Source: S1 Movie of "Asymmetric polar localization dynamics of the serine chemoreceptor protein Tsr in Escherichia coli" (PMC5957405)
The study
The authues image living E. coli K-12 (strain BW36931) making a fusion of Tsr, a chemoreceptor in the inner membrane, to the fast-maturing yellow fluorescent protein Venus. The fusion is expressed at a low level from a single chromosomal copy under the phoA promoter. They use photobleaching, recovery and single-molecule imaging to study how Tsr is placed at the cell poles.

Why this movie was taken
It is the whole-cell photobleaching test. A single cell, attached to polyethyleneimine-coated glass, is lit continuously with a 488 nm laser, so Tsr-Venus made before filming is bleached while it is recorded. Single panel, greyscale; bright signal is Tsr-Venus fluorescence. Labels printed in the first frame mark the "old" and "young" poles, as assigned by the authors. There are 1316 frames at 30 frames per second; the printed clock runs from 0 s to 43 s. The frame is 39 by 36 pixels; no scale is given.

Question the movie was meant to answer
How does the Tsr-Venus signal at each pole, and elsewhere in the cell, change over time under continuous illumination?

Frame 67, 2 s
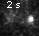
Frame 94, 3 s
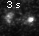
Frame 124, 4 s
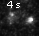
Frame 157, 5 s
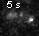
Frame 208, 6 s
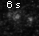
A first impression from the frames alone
The young pole's Tsr pool spreads toward midcell while the old-pole group stays in place. Seen: the young-pole signal goes from a patch at the cap (frame 113) to a spot on one side (124), then a broad patch reaching toward midcell (151, 157), then a compact patch between pole and midcell (188, 208), leaving little at the pole. By the notes' estimates, signal between the young pole and midcell rose by about half while the young half as a whole did not dim. Bleaching alone cannot make the neighbouring membrane brighter. Inference: much of the young-pole Tsr is not locked in an array and moves out within seconds, so that pole's decay curve mixes escape with bleaching. A loose cluster, many free receptors, light-induced loosening or a focus change at that end could all contribute. Only one cell is shown.

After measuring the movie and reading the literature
Receptors shift off the young cell pole
In one E. coli cell, much of the fluorescent serine receptor left at the younger pole shifted along the cell towards the middle over a few seconds while the group at the older pole stayed put and faded, which fits the authors' own statement that receptors at the younger pole are loosely held.

The serine receptor Tsr gathers at the poles of E. coli. This movie bleaches one whole cell and asks how each pole fades. Two limits come first. The tests that would settle the cause (cell outline, laser power series, CheA/CheW mutants, unsaturated data) cannot be run here. And the same transfer test passes in 0 of 4 other movies, with near misses in S3 and S5.

The shift is seen in 1 of 1 cell. Between about 3 and 5 s the young cap falls to 0.48 of its level while the membrane beside it rises to 1.58 and the next columns to 1.51; the whole young side is at 0.84 and the cell at 0.78. Raw values rise too. Haze outside the cell brightens near 5 s and inflates the gain, but the columns nearer midcell are still about half again brighter at 7-8 s, when the haze has gone. The peak of the young half moves from column 8 to 18, while the old pole stays within a fraction of a pixel. The cell end stays in place. 'Did not dim' is too strong: the young side falls to 0.67-0.84 over 4-7 s. The threshold test also fires in two dim late windows of this movie, so it is not specific alone.

Bleaching cannot brighten a neighbour, so some receptor moved. That supports the reader's inference that this pool is not locked in place and that loss from the polar region mixes exit with bleaching, for this cell. I first took the patch for one moving cluster. A compactness test went against that: at 4-5 s the patch is about as spread as a smooth pool with the same noise (0.30 against 0.28), and far from the old-pole spot (0.55). A loose pool of many receptors and small groups fits better. What set it moving after more than 3 s at the cap, when free receptors would have left within about 1 s (model), is untested. The old pole may add a little near 5 s.

The paper already has the substance. Its S1 legend says small clusters or single molecules are more mobile near the young pole, and sheltering the dim pole cost it 90% of its signal (n = 50) against 25% (n = 21) for the bright one. It does not trace this event, and it calls the young-pole curve in Fig 1C an expected exponential decay. Beyond the paper, only that detail in one cell remains. A side caution: the old-pole peak is flat from 1 to 5 s, so compression may exaggerate its early stability. Real, but ordinary.

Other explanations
1. One cohesive cluster moves as a unit: about 15%. For: one track in the kymograph and a shifting peak. Against: the compactness test, the wide patch, and a per-frame brightest point that jumps by several columns.
2. Old pole supplies most of the midcell gain: about 7%. Signal beside the old pole near 5.2 s and columns 20-24 back to 1.12 at 5-5.5 s show some contribution, but columns 20-24 are at 0.48-0.65 while the cap's neighbours are already at 1.29-1.58.
3. Young end moving or defocusing: about 5%. Against: left edge 4.0-5.1 and a sharp cap spot at 9-10 s. No outline was filmed, so a brief tilt between 4 and 8 s is not fully excluded.
4. Bleaching alone, haze or display scaling: about 3%. Bleaching cannot raise raw values next door; haze explains only part, and not 7-8 s.
5. Light-induced loosening: cannot be tested; compatible with the best explanation.

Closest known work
PMC5957405 (source, opened) is the nearest: same strain and cell, loose and leaky young pole, mobile small clusters near it. Left as new: only the trace of this one event and the remark that it feeds into Fig 1C.
PMC6202326 (opened in part): small Tar complexes are subdiffusive, slower when larger, with mobility that differs between pole and side; large lateral clusters are static over generations. Differs: another receptor, no exit of a polar pool within seconds.
PMC3203854 (opened, passages): FRAP at polar clusters, stable core plus a fast unincorporated pool. Differs: no old/young comparison in the passages read.
PMC2691949: not opened, abstract opening only. Oh et al. 2014 Biophys J: cited in the source, not found by search, not read.

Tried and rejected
One moving cluster, my first preference: dropped after the compactness test. Repeated frames: none among those kept. Cell shift: edge and old pole in place. Pure bleaching: neighbours rise. Gaussian fits after 7 s are too broad to count as tracking. Brightest-point tracking too jumpy for a diffusion coefficient, so none is claimed. A window centroid in S3-S6 hardly moved; the transfer test replaced it. One script failed part way and was rerun. Not possible here: cell outline, laser power series, mutants, unsaturated data.

